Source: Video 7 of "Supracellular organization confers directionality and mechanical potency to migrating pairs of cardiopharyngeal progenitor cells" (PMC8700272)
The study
The authors combine computer simulations with confocal imaging of embryos of the tunicate Ciona robusta. They study trunk ventral cells (TVCs), heart and pharyngeal muscle progenitors that normally migrate as a pair from the tail into the ventral trunk, while their sister cells, the anterior tail muscles (ATMs), stay behind.

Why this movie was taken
To look at groups larger than the normal pair. Constitutively active Ras (Mesp>Ras ca) is misexpressed in the B7.5 lineage, which gives rise to TVCs and ATMs, to push ATMs towards TVC fate. Green: nuclei of B7.5 lineage cells (Mesp>H2B::GFP). Magenta: epidermal cell membranes (hCD4::mCherry), used to orient the embryo. Single panel, live confocal. The methods give a stack about every 3.5 min for 4-5 h, from embryos mounted at about 4.5 h post fertilization; no clock is printed. The scale bar label is inverted and appears to read 20 µm.

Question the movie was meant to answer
When Ras is active throughout this lineage, which labelled cells move, and how are they positioned relative to one another over time?

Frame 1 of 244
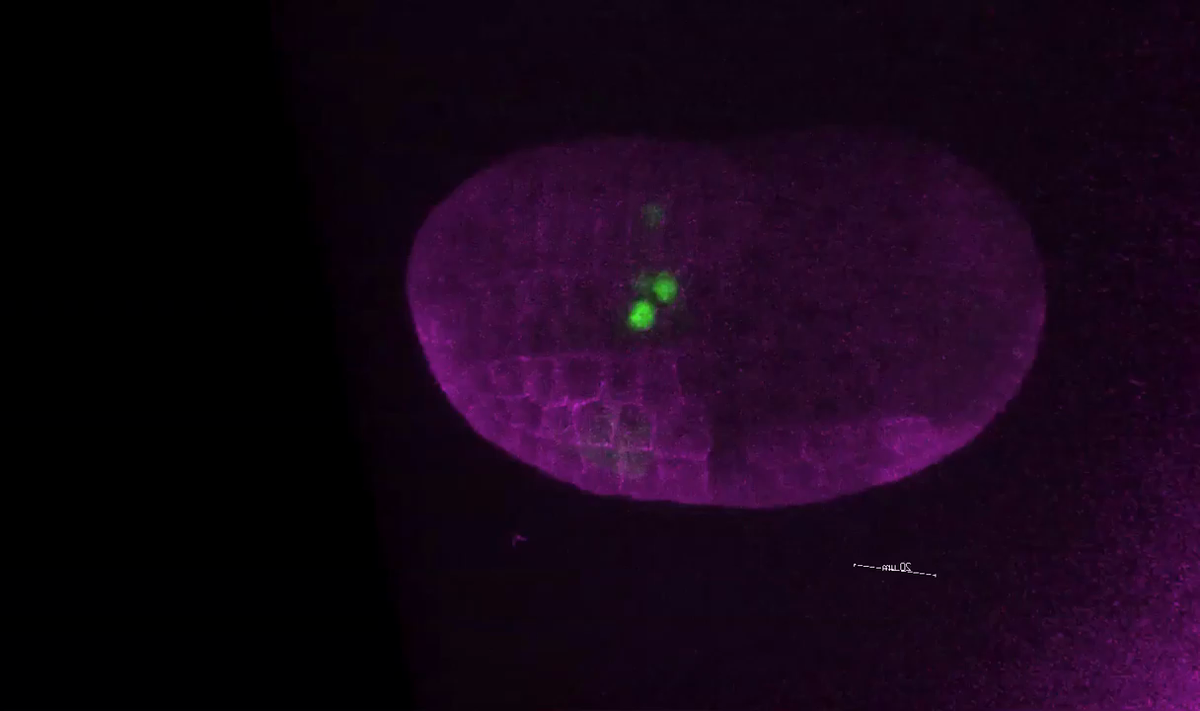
The B7.5 lineage descends from one Mesp-expressing blastomere on each side of the embryo. From other work, each side's two founder cells divide asymmetrically, giving two small anterior TVCs and two larger posterior ATMs. FGF/MAPK signalling, acting through Ras and Ets, is sustained only in the TVCs, where it switches on FoxF and motility. The ATMs lose it and become tail muscle. The TVC pair then crawls into the trunk over the ventral epidermis, with one cell leading and one trailing. Constitutively active Ras removes the need for the upstream signal, so would-be ATMs should also become motile. The test is whether a group larger than two still moves together and takes up an orderly arrangement.

For now the lineage is still compact and migration is not evident. The embryo is short and rounded, with only a shallow indentation and no extended tail, so it is probably at a neurula to early tailbud stage. Two strongly H2B::GFP-positive nuclei lie almost touching. A fainter signal sits beside them and a weak nucleus lies about 20 µm off on one side, which could be their deeper relatives. A diffuse labelled patch under the epidermal rows of the opposite flank has no clear nuclear outline and may be contralateral lineage, seen out of focus through the embryo. The bright pair could be undivided founders or their daughters; nuclei alone cannot show fate. Membrane-labelled epidermal cells form rows along that flank, but which end is trunk is not yet certain.

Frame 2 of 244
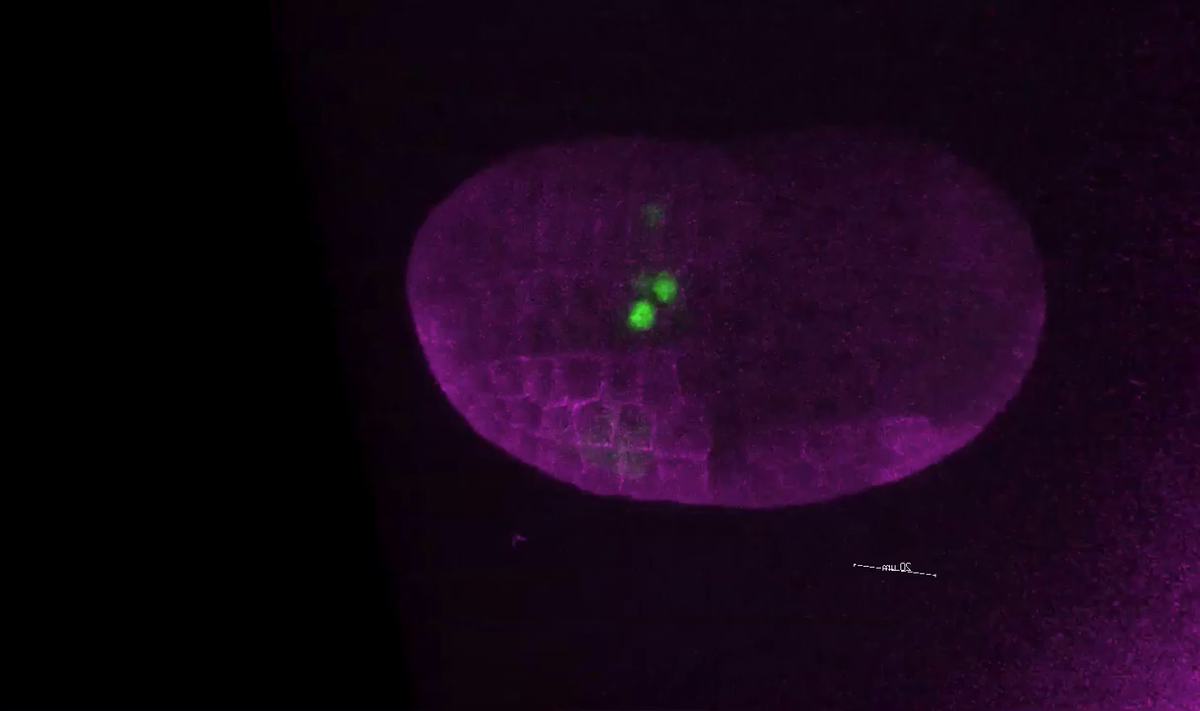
The B7.5 lineage did not visibly change: the two bright H2B::GFP nuclei, the fainter signal beside them and the distant weak nucleus all keep their places, and the membrane-labelled epidermal cells keep the same borders. No nucleus shows condensed or separating chromatin, so there is no sign of division here.

This stillness says nothing about motility, because both frames show the same confocal stack; each stack is held for four or five frames. Constitutively active Ras would also be expected to act through Ets-dependent transcription, with FoxF and other motility effectors needing time to accumulate before cells move. Whether the would-be ATMs have taken on TVC behaviour therefore remains open.

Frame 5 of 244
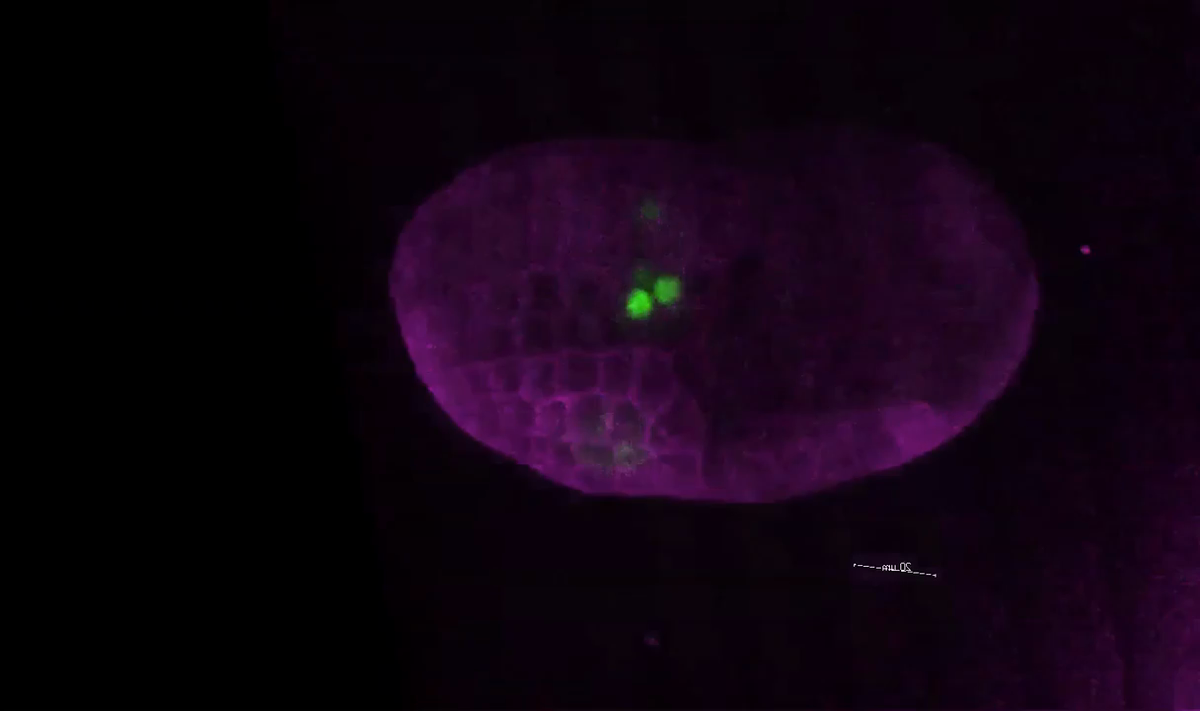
The B7.5 cells are shifting slightly against one another but are not yet migrating as a group. The two bright H2B::GFP nuclei stay close together, but the line joining them has swung from oblique to nearer the embryo's long axis. Relative to each other they moved only a few micrometres, more than the slight drift of the whole embryo explains. Neither nucleus shows condensed chromatin, and the fainter neighbour and distant nucleus keep their places, so no new cell has appeared.

This is the next confocal stack, only a few minutes on, and the embryo's length, about 160 µm, has not clearly changed. Elongation is therefore unlikely to have turned the pair. A small tilt of the embryo, early crawling or nuclear repositioning could each do so, and nuclei alone cannot separate these. More epidermal borders are now outlined by hCD4::mCherry, perhaps from a change in imaging depth. Active Ras has not produced visible directed movement so far.

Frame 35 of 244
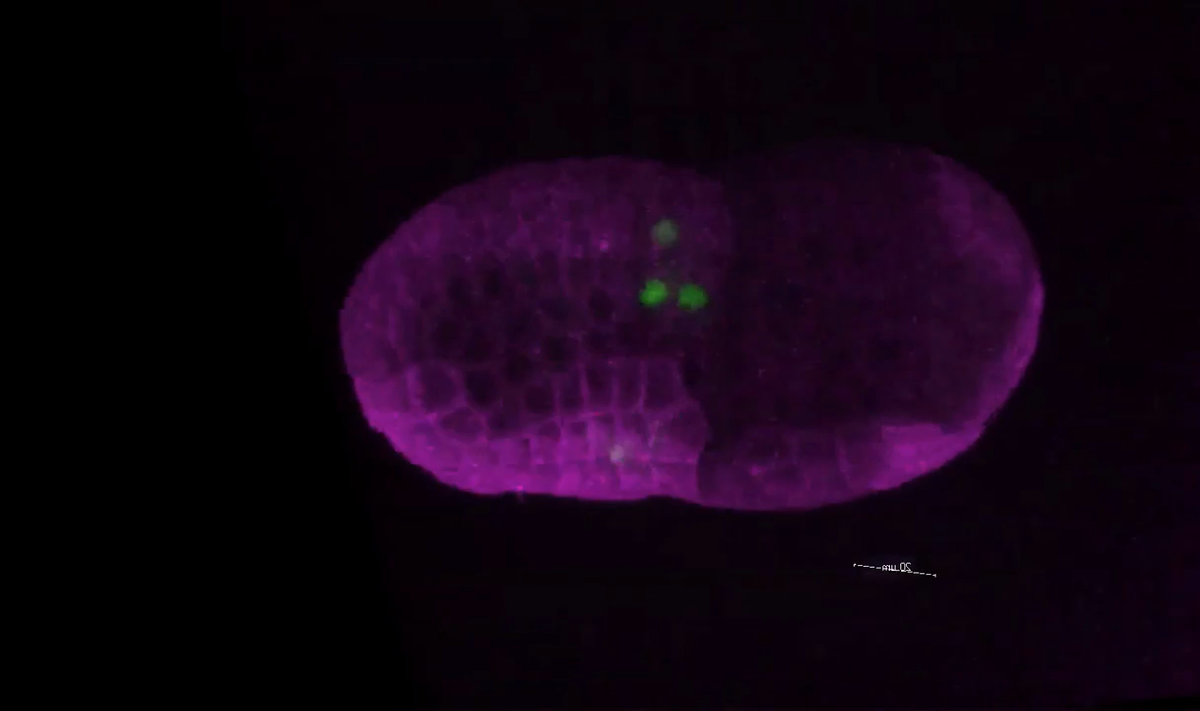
The embryo is entering early tailbud elongation, and the B7.5 nuclei are spacing out without yet migrating as a group. The body lengthens from about 160 to 173 µm and its mid-body indentation deepens, with most of the growth in the half with strongly outlined epidermis. The lineage stays near that constriction, which probably marks the trunk–tail boundary, though which half is trunk is still unclear.

The bright pair first lines up along the long axis, then gradually opens a clear gap. The weaker nucleus to one side comes closer to the pair, from about 23 to 16 µm, and brightens. On the opposite flank the diffuse patch sharpens into a compact nucleus, with a second, much fainter one beside it from about frame 22; both stay distant and are probably contralateral relatives. No metaphase plate or separating chromatin is seen, so these cells seem to be rearranging rather than multiplying. Elongating tissue could stretch the pair apart, but probably cannot alone explain the third nucleus's approach; convergence toward the midline, a slight roll of the embryo or early motility could contribute. Active Ras has therefore not yet produced clear crawling away from the constriction.

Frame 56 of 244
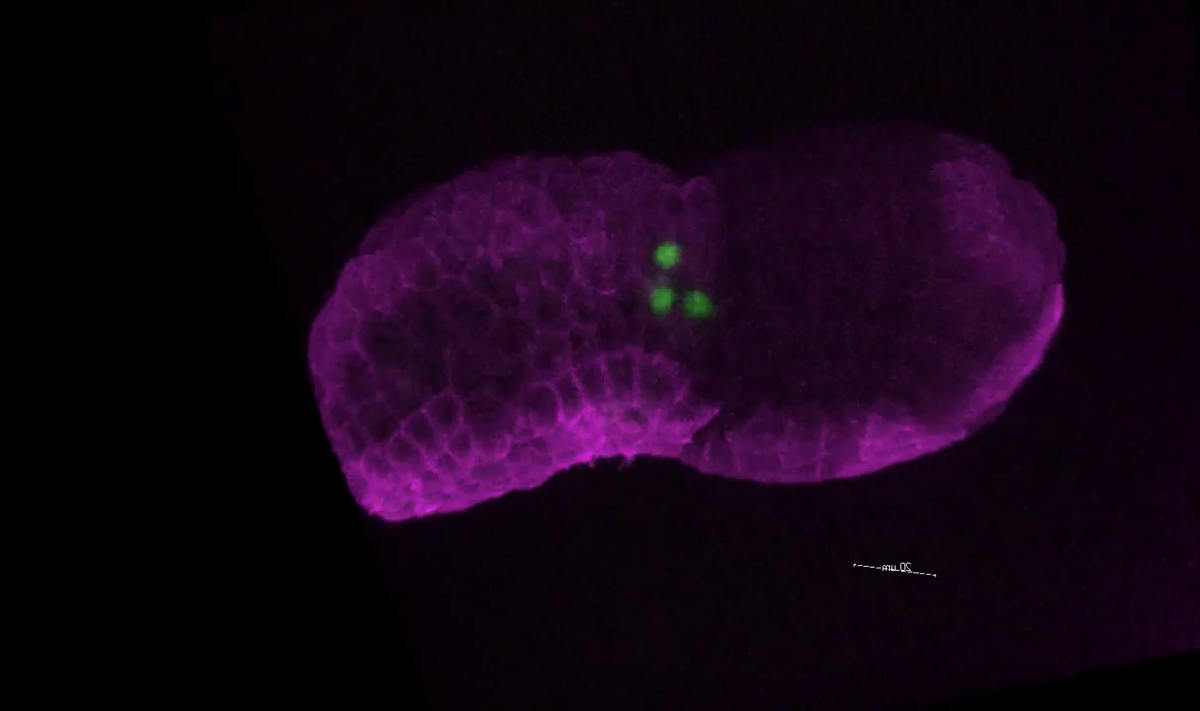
The embryo is bending sharply at its mid-body constriction while the labelled B7.5 cells close up into a compact trio. The half with strongly outlined epidermis lengthens and swings toward one flank, mostly late in the interval. This half is therefore probably the tail, which in Ciona normally bends ventrally, and the cells beside the constriction sit where anterior tail and TVC precursors would be expected.

The third nucleus moves from about 15 to 11 µm from its nearest neighbour and now matches the pair in H2B::GFP brightness, through reporter build-up or a shallower position. The original pair stops separating and tilts slightly, placing one nucleus nearest the presumptive trunk. Bending could carry the cells closer together, so this need not be active crawling. No division is visible among the three, and none has clearly crossed the constriction. On the opposite flank two weak nuclei of similar brightness lie side by side around frames 43–48, then both fade from view, probably as they turn deeper, so the presumed contralateral cells cannot be followed further.

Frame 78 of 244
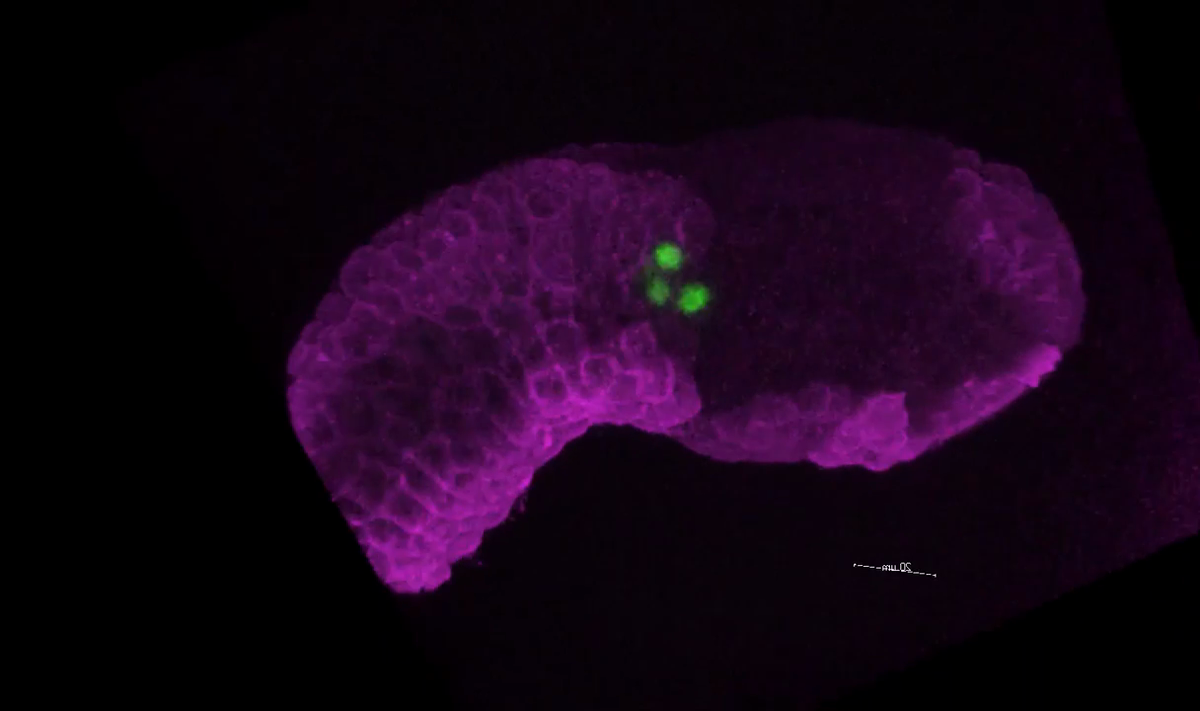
The tail keeps curling ventrally while the B7.5 trio holds at the trunk–tail boundary. The visible end of the tail swings about 17 µm ventrally, most clearly in the second half of the interval, and epidermal cells on the concave side crowd at the bend. The tail's outer side is cut straight, probably by the imaging volume, so its growth and narrowing cannot be judged here. In other Ciona work, notochord intercalation drives lengthening and ventral actomyosin contractility in the notochord drives bending, so both probably act here, though the notochord is unlabelled.

The trio tightens slightly. The nucleus farthest from the concave, presumably ventral, side goes from about 11 to 9 µm from its posterior neighbour, while the nucleus nearest the trunk keeps its spacing and leads the triangle. The posterior nucleus dims as the leading one brightens, probably because their depths change. The leader gains a few micrometres on the epidermal edge at the constriction but not on the trunk's front, so tissue bending explains this as well as crawling does. No division is visible, and Ras-driven migration is not yet evident.

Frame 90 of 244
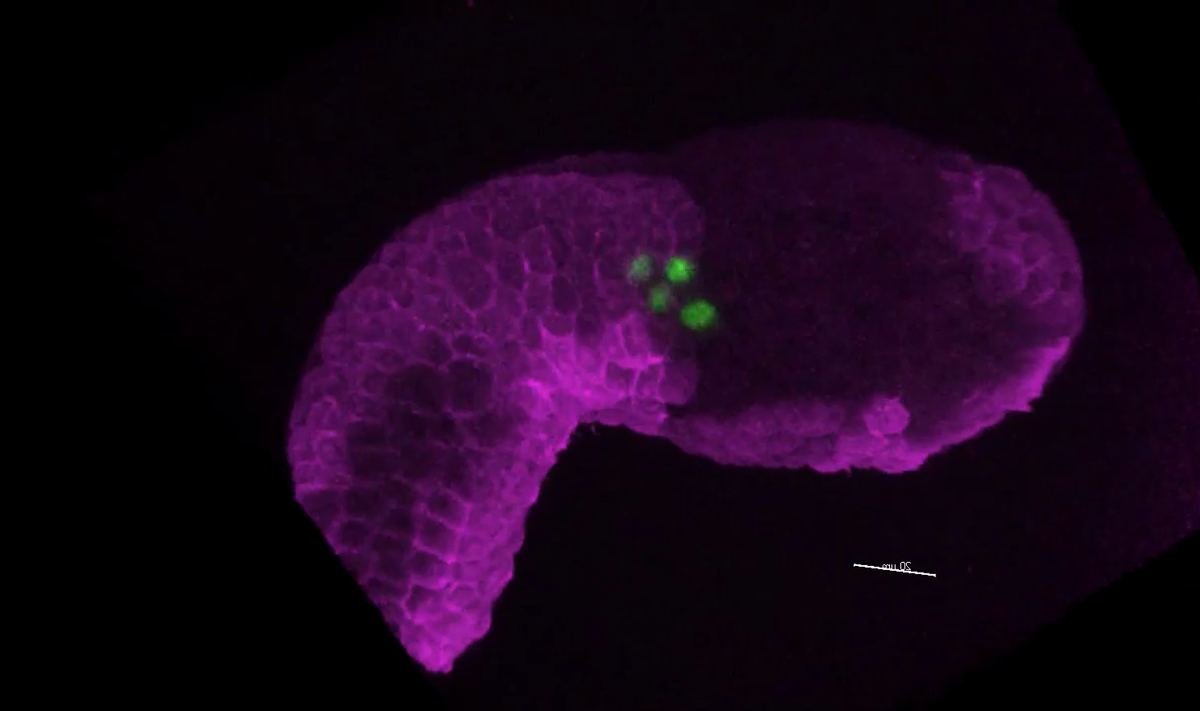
The B7.5 group now shows four cells on this side instead of three, which fits the normal per-side complement of two TVCs plus two would-be ATMs. The fourth H2B::GFP nucleus appears dimly on the tail side of the trio and brightens gradually, while the other three stay intact. It was therefore probably deeper or weakly expressing, not born by division; it may be the faint signal that lay beside the original pair at the start.

The four form a small diamond with neighbours 9–12 µm apart, and the cell nearest the trunk still leads. The leader moves about 4 µm, mostly ventrally, and its partners follow, so spacing barely changes. It now sits at the edge of the strongly outlined tail epidermis but has hardly gained on the trunk's front. This could be early collective crawling, but the sharpening ventral bend could also carry the cells along.

Epidermal cells of the tail line up in clearer rows, consistent with continuing elongation.

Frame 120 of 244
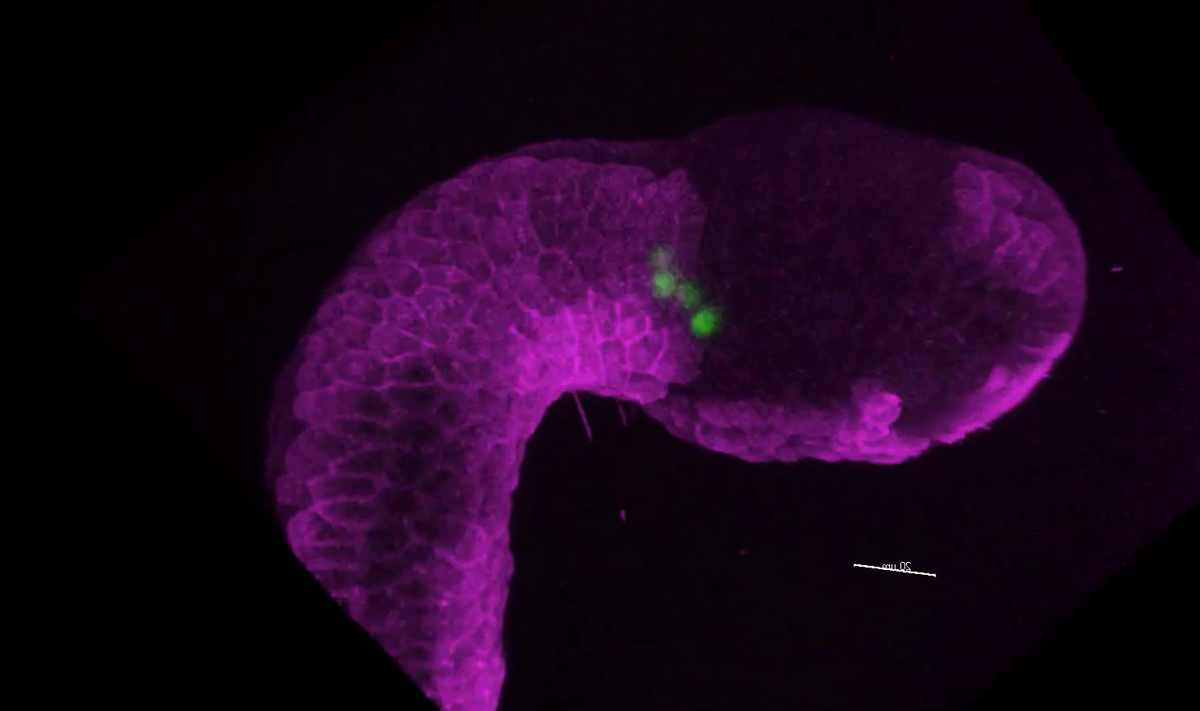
The four B7.5 cells are rearranging from a diamond into an oblique, nearly single-file chain, the first sign here of the order expected in a migrating TVC group. The cell nearest the trunk stays in the lead throughout. The bright dorsal cell slides ventrally, fastest in the second half of the interval, and closes from about 12 to 8 µm behind the leader. It ends between the leader and the cell that had followed it, which now lies about 13 µm back, with the dim cell last. The two middle nuclei trade brightness as they shift, suggesting depth changes, so a slight roll of the embryo could also make the diamond look more linear.

The leader gains only about 2 µm toward the ventral trunk while the trunk's front barely moves. Intercalation, driven by motility or by squeezing at the boundary, therefore outweighs net advance. Four nuclei persist with no visible division, and none is clearly left behind, as would be expected if Ras had recruited would-be ATMs. Meanwhile the tail lengthens beyond the imaged volume.

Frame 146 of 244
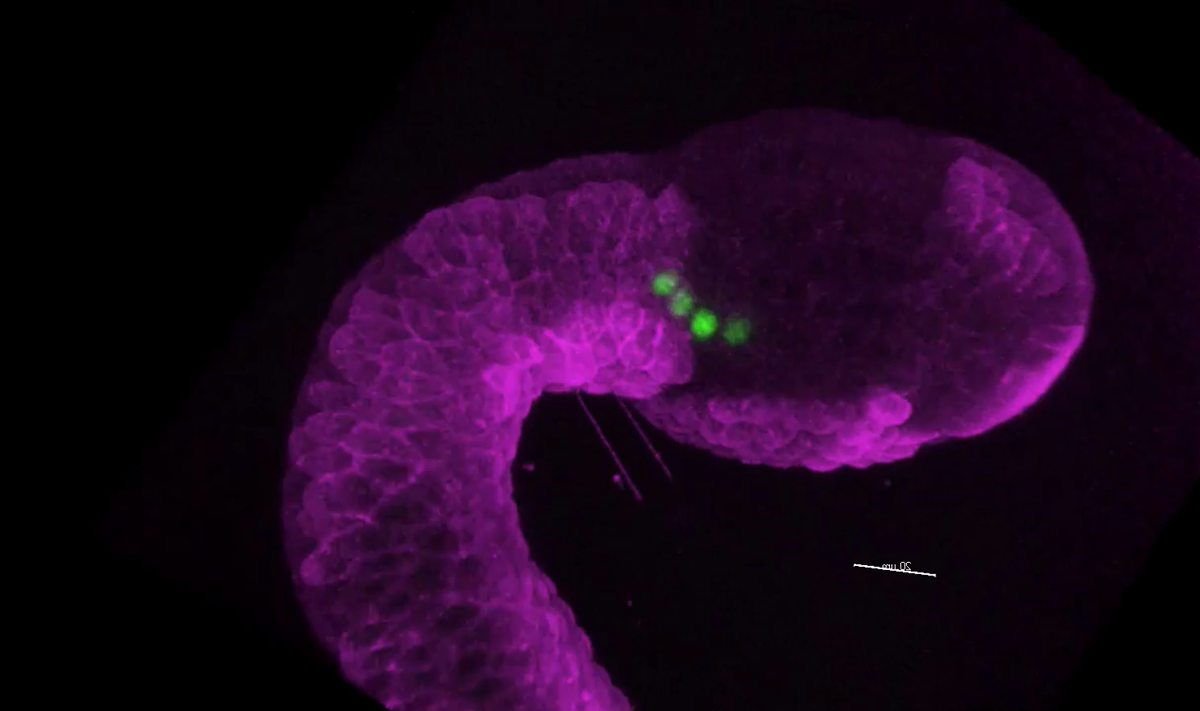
The four B7.5 cells are now migrating into the ventral trunk as a single file, the first clear net advance of the group. The leader goes about 8 µm, turning from a ventral to a mostly anterior course, while the trunk's front shifts only about 2 µm and the tail epidermal edge moves slightly backward. Tissue bending alone therefore no longer explains the movement well.

The front cells move first and the last cell makes most of its roughly 6 µm advance later, so the group probably stays attached while followers catch up. The last nucleus has closed up, leaving a nearly even spacing of 6–8 µm. All four move without visible division, consistent with active Ras giving would-be ATMs TVC-like motility, although nuclei do not report fate or protrusions.

The leader dims while the second nucleus becomes brightest, perhaps because the leader goes deeper. Meanwhile the tail sweeps further ventrally toward the trunk, consistent with continued elongation and bending.

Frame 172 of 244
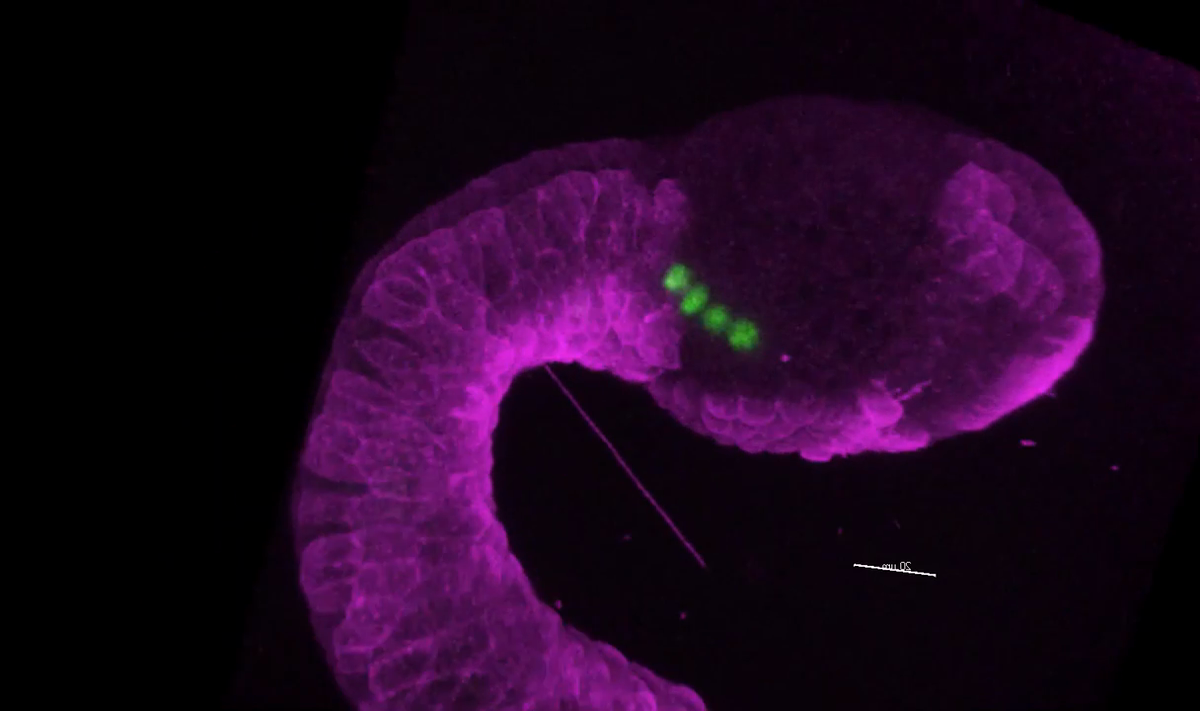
The four B7.5 cells tighten their file into a straight, evenly spaced chain, mainly because the followers catch up while the leader advances only modestly. The leader had opened a gap of about 8 µm ahead of the second cell. That gap is now about 7 µm, matching the other intervals, and the cells keep their order. The three followers each shift 3–4 µm, mostly late in the interval, against about 2 µm for the leader.

Measured against the trunk, which drifts by a similar amount, the advance is small and largely ventral, so a slight roll could account for some of it. The last cell has nevertheless come level with the tail epidermal edge, which itself pulls back by about 3 µm, so not all of this gain is crawling. Closing gaps without overtaking suggests that cell–cell adhesion or shared guidance holds the group together, though neither is labelled. No would-be ATM is left behind and none divides.

The tail sweeps farther beneath the trunk in a smoother, more open curve, consistent with continued elongation.

